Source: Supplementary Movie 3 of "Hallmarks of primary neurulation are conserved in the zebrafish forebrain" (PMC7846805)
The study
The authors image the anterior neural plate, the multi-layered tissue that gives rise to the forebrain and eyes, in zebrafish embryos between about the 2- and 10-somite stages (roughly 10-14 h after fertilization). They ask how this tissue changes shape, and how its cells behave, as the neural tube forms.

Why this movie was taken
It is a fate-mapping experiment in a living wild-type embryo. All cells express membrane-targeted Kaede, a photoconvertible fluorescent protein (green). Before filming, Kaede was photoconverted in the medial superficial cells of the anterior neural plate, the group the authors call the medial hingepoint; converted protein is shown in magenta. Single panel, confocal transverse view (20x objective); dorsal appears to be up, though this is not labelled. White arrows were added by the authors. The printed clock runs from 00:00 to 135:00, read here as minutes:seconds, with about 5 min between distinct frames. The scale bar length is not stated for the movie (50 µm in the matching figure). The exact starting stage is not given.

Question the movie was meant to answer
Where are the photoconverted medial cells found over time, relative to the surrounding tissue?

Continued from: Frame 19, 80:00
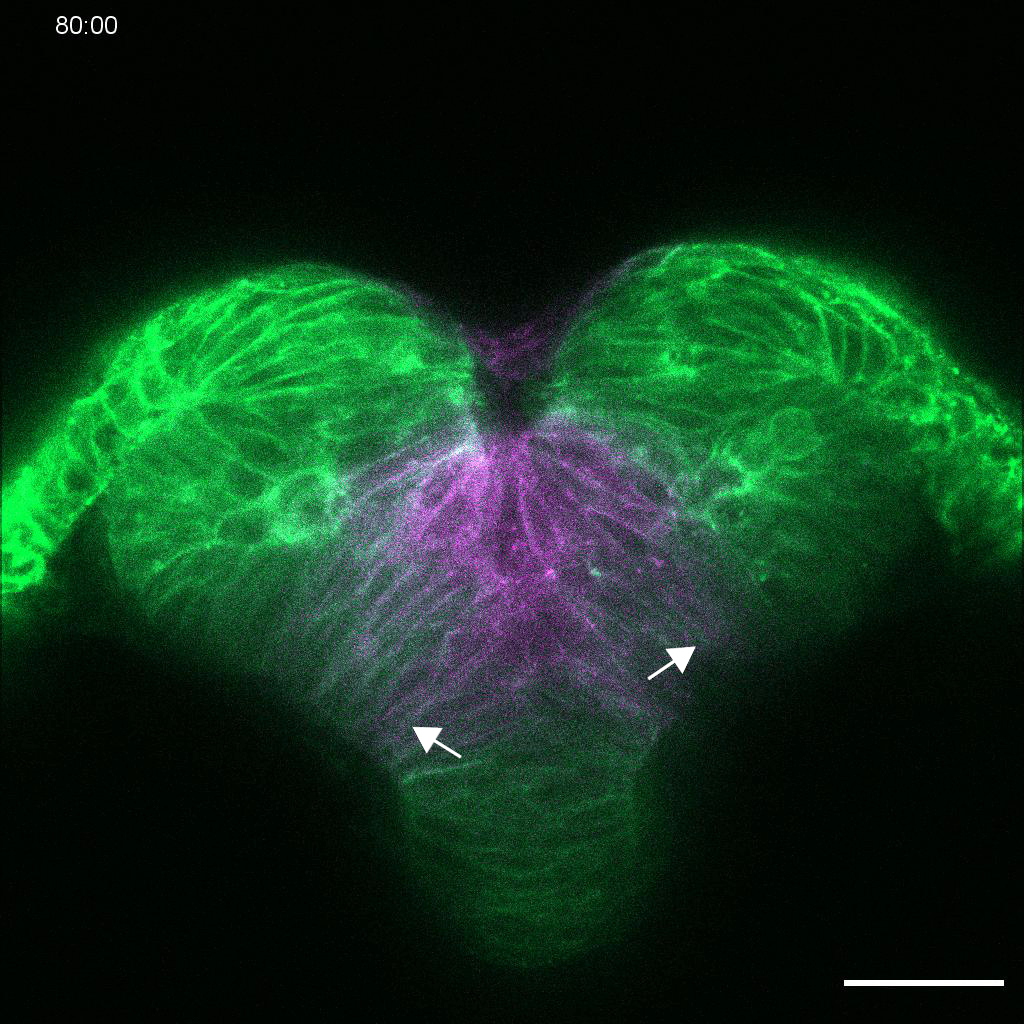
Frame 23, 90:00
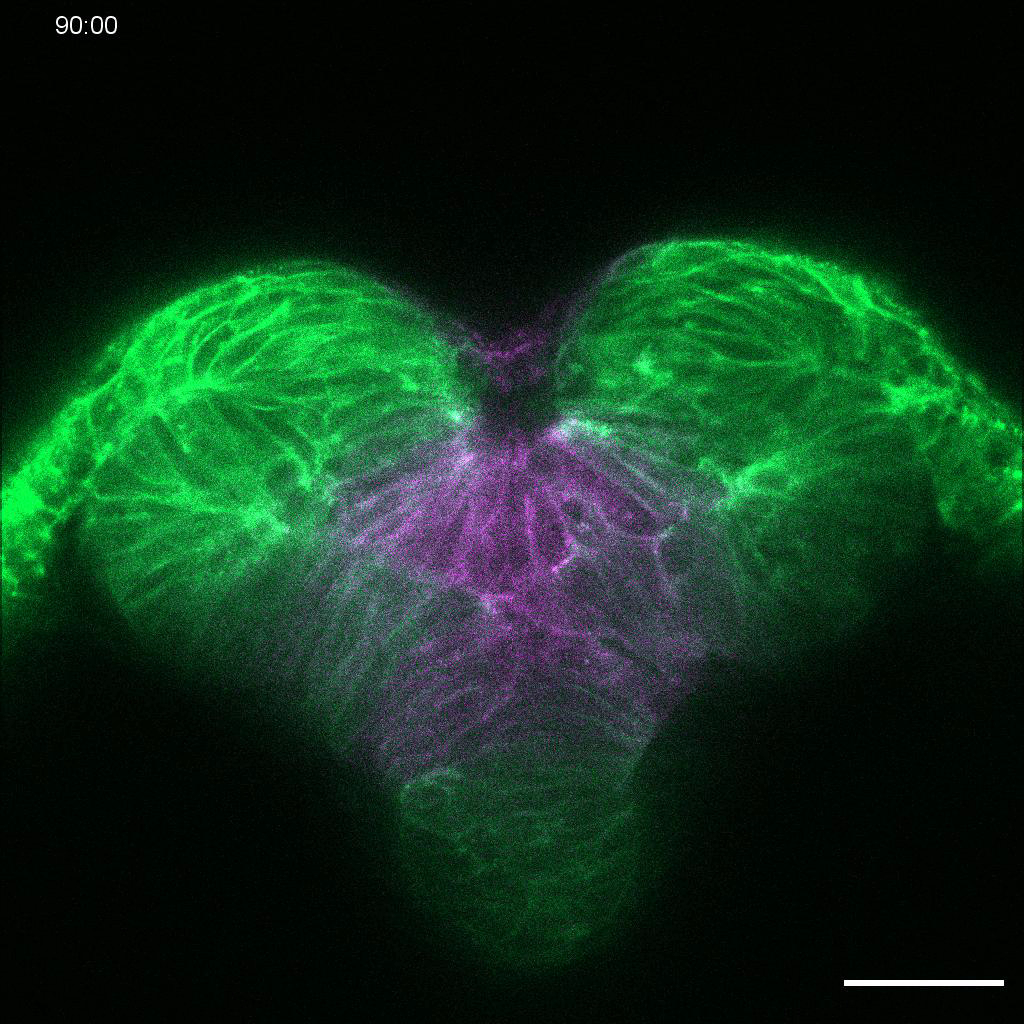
The marked medial tissue now resolves into two tiers. Slender, strongly converted cells still taper to the groove floor, but their broad ends stop along a distinct edge partway down, becoming clear by 85:00 and persisting. Below it, paler converted and mixed-Kaede membranes curve down to the arched boundary. This weakens my earlier suggestion that elongated medial cells span the plate: probably many do not, and the lower tier may be separate cells that moved inward or were partly converted at the start. A slight focus shift may sharpen the edge.

The groove does not close. Its floor sinks only slightly and widens a little, while the shoulders hold their height and the enveloping film still bridges it.

In each flank, membranes increasingly radiate from a bright focus just beside the marked group, and the flank's outer margin bulges slightly outward, more on one side. The large round cells seen there are gone, with no daughters identifiable. In zebrafish eye formation, cells polarize around a future optic lumen as the vesicles push out; these foci may be an early sign, but no polarity marker confirms it.

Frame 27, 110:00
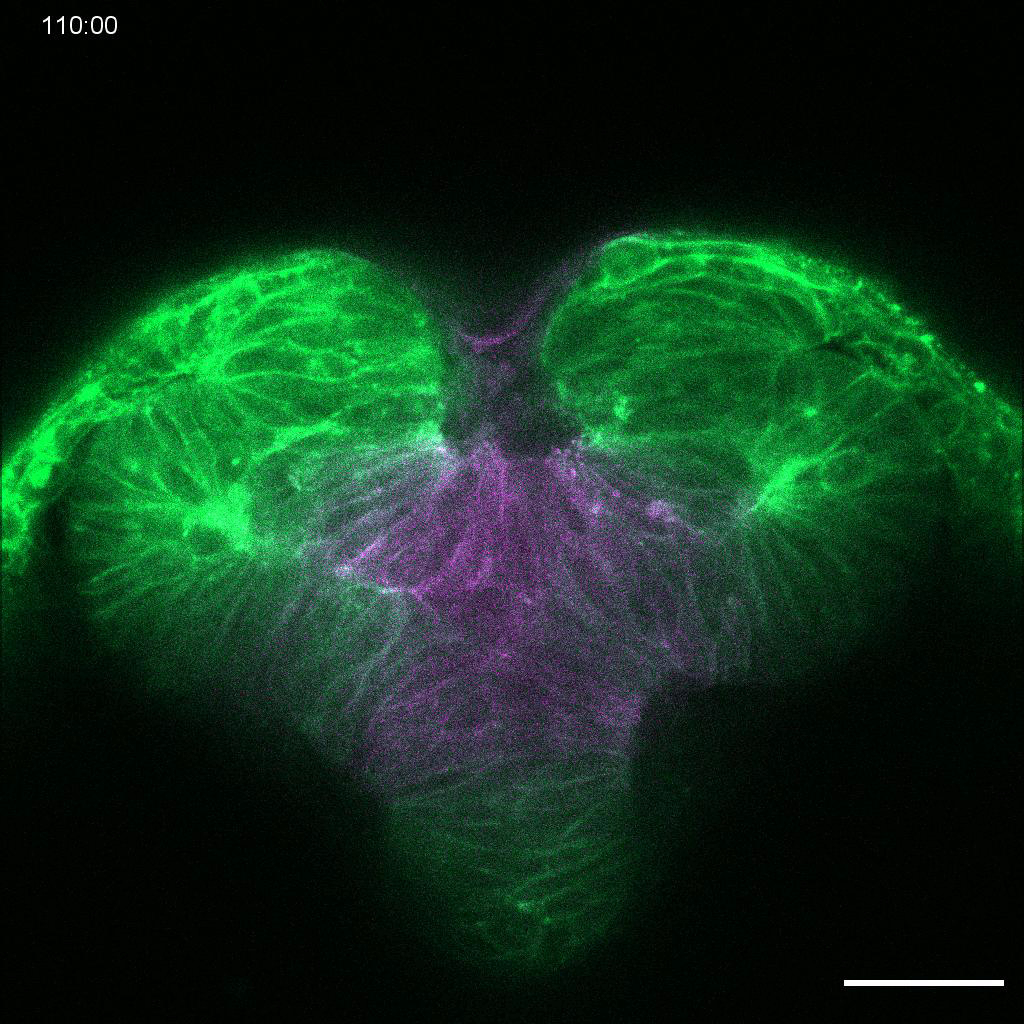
The eye-forming flanks are becoming more clearly organized around paired internal foci, while the medial tissue lengthens between them. Both foci shift gradually away from the midline, their membranes radiating more crisply in several directions. This strengthens the idea of cells polarizing around future optic lumens, although no open lumen is convincing and polarity is unmarked.

Converted cells remain focused on the groove floor, but the lower edge of their tier survives mainly on one flank. Elsewhere, rounded and polygonal outlines give way by 105:00 to slender membranes running deeper. The two-tier pattern I described is therefore not a stable division: cell elongation or intercalation probably blurs it, though a focus shift could contribute.

The groove changes shape rather than simply staying open. Its base widens from about 27 to 42 µm, so the hinge floor broadens, while its mouth begins to narrow, from about 50 to 40 µm, as the rounded folds lean together beneath a thinner, smoother enveloping film. In another live study of this forebrain, the hinge angle likewise widened slightly just as the folds sealed (PMC10659374). At one corner of the floor, a bright converted patch becomes scattered granules, possibly vesicles or fragments of a dying cell; this single section cannot distinguish them.

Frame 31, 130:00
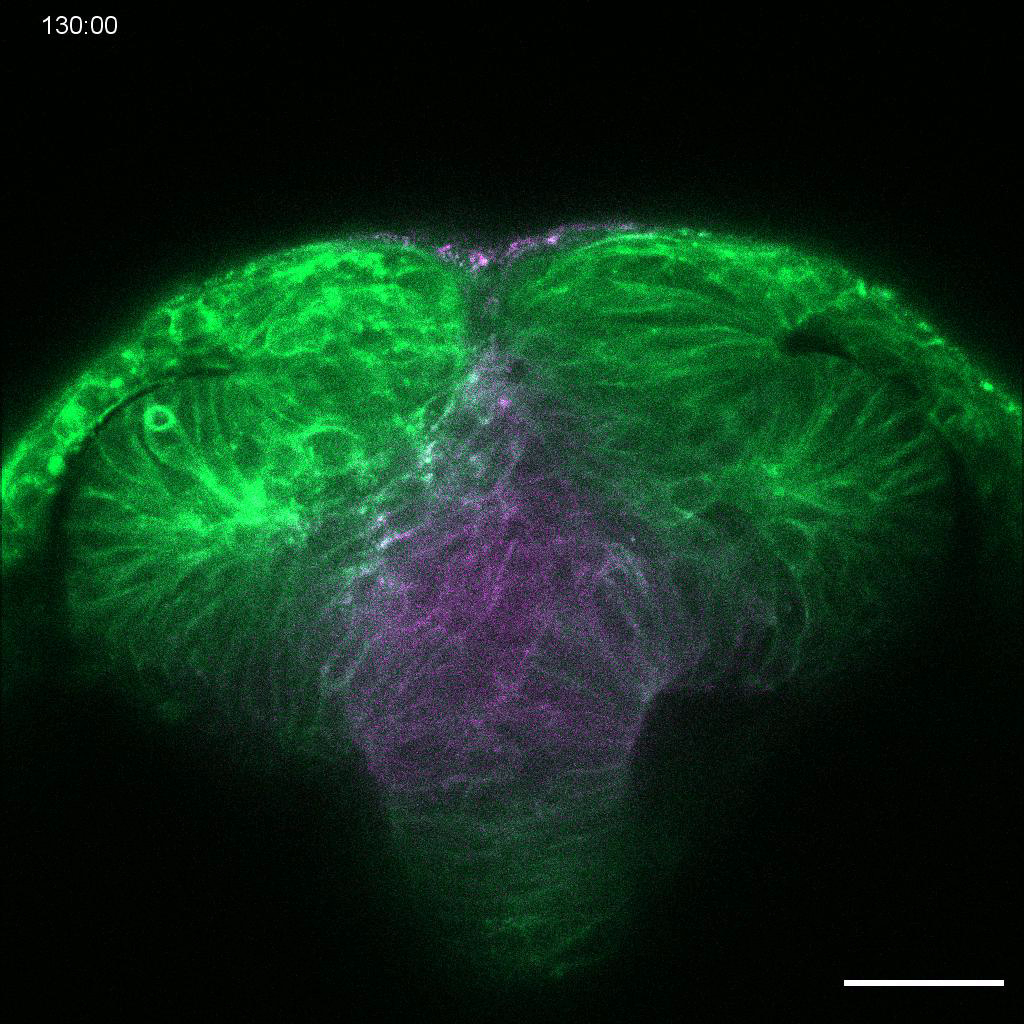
The neural folds now meet across the midline. The groove's mouth narrows from about 40 µm to about 13 µm, and the open space first shrinks to a slit by 120:00. From 115:00, tissue carrying both Kaede forms rises from the floor and fills roughly the lower half; above it, unconverted fold walls converge on a thin dark seam. The shoulders barely rise, so closure comes mainly from the walls approaching. V-shaped grooves in the zebrafish anterior forebrain also seal from deep to superficial (PMC10659374). The enveloping film, now granular, lifts from the gap to lie nearly level with the fold tops.

The strongly converted cells end up buried: they stay deep at the midline above the arched boundary, while mixed-Kaede cells form a peak over them. Flanking cells probably moved in over the hinge, although some medial cells may have extended upward, and drift to a more closed level could exaggerate the speed. A small dark pocket at the converted apex, clearest at 125:00, disappears by 130:00; it may be a remnant of the groove.

Laterally, a dark cleft separates the rounded flanks from overlying ectoderm more clearly, and their cells still radiate from internal foci, supporting optic vesicle formation. One focus becomes more diffuse, and no lumen is evident.

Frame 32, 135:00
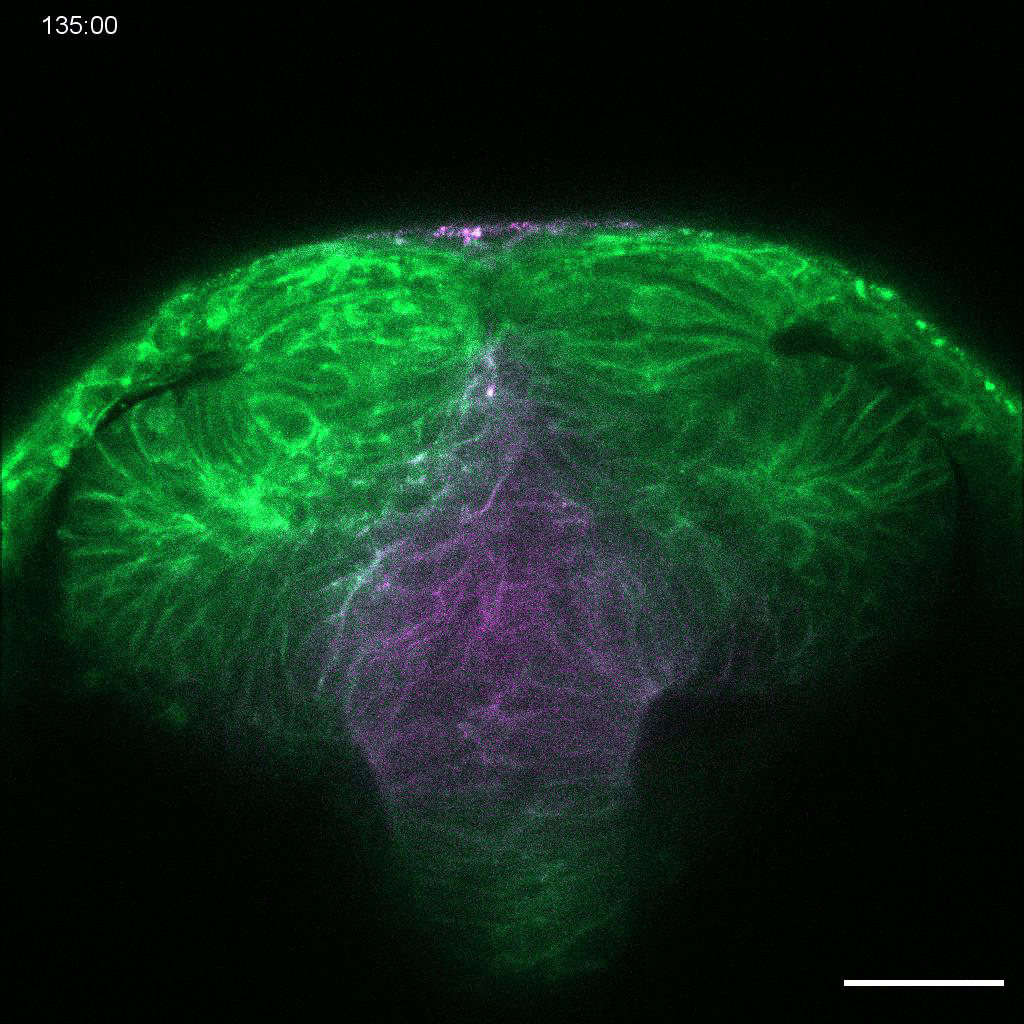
The folds finish closing at their surface: the last notch disappears and the granular enveloping film now runs almost flat across the midline. Beneath it, unconverted cells from both sides meet at a narrow seam, while the mixed-Kaede peak reaches only its lower end. The upper closure therefore looks mainly like apposition of unconverted fold cells, probably telencephalic from their position, though whether they adhere or cross the midline is unresolved.

The marked medial cells have gone from the surface to a buried midline domain, probably through infolding followed by converging flanks covering them. Their strongest signal stays deep, above the barely moving arched boundary, and slender membranes replace some rounded outlines, suggesting elongation or a slight focus change.

Both eye-forming flanks keep their radial foci without an evident lumen. A rounded cell now sits close to one focus and a larger one lies in the opposite flank; both may be entering mitosis, which neuroepithelial cells usually do near their apical side.

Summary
The anterior neural plate folds inward at its midline and then closes over the cells that marked the fold. At 00:00, converted medial cells form a broad block at the surface. By 30:00-35:00 they sit at the base of a steep V-shaped groove, with narrow surface ends and broader deep bodies. This shape fits apical constriction, probably aided by converging flanks, but the movie cannot measure either force. The groove keeps deepening, from roughly 32 µm at 30:00 to 56 µm at 75:00 (taking the bar as 50 µm), through both floor sinking and fold elevation. Flank cells divide meanwhile, most clearly between 65:00 and 70:00. The marked tissue spreads deeper, probably through elongation or intercalation. Between 90:00 and 110:00 the groove's base broadens as its mouth begins to narrow. It becomes a slit by 120:00, fills from below with mixed-Kaede tissue, and is closed above by unconverted fold cells at 130:00-135:00. Flank cells organize around paired internal foci, consistent with optic vesicle formation.

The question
The movie answers this clearly for the group, partly for individual cells. The converted cells start at the medial surface (00:00), move to the groove floor (35:00), stay anchored there while marked membranes extend deeper and outward beneath the flanks (75:00-90:00), and end mainly buried at the midline (135:00). There they lie above the arched boundary and between the eye-forming flanks, with a mixed-Kaede peak reaching the lower seam. The authors conclude that they join the deep layer of the eye field. The positions fit, and earlier tracking showed core eye-field cells intercalating between deeper ones with their apices kept at the midline (PMC3898423). Graded conversion edges, fading signal, acquisition breaks at 40:00 and 80:00 and a single optical section prevent tracing of single cells here, so the deeper spread could be elongation, intercalation or initially weak marking.

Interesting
1. Flank cells radiate around paired foci by 90:00, before the groove closes. Early apicobasal polarity in the eye field is already known (PMC3898423); this timing suggests that it does not need midline closure. The pattern is clear, its meaning moderately likely. Imaging Pard3 or ZO-1 in embryos with blocked closure would test this.

2. Infolding and final closure are separated by a phase in which the hinge floor broadens. Different forces may drive them, or closure may zipper into this plane from elsewhere, as forebrain folds do from a central contact (PMC10659374). The shape change is fairly certain, the cause uncertain. Volumetric imaging, with local myosin inhibition or laser cuts in hinge or fold cells at each stage, could distinguish these.

3. A converted film bridges the groove, then flattens and turns granular as the folds meet. Periderm is known to bridge this gap in more posterior forebrain sections (PMC10659374), so the film is probably enveloping layer. It might restrain or help pull the folds, or simply follow them; granules could be vesicles or cell debris. Confidence in a mechanical role is low. An enveloping-layer reporter, a death marker and local film ablation would help.

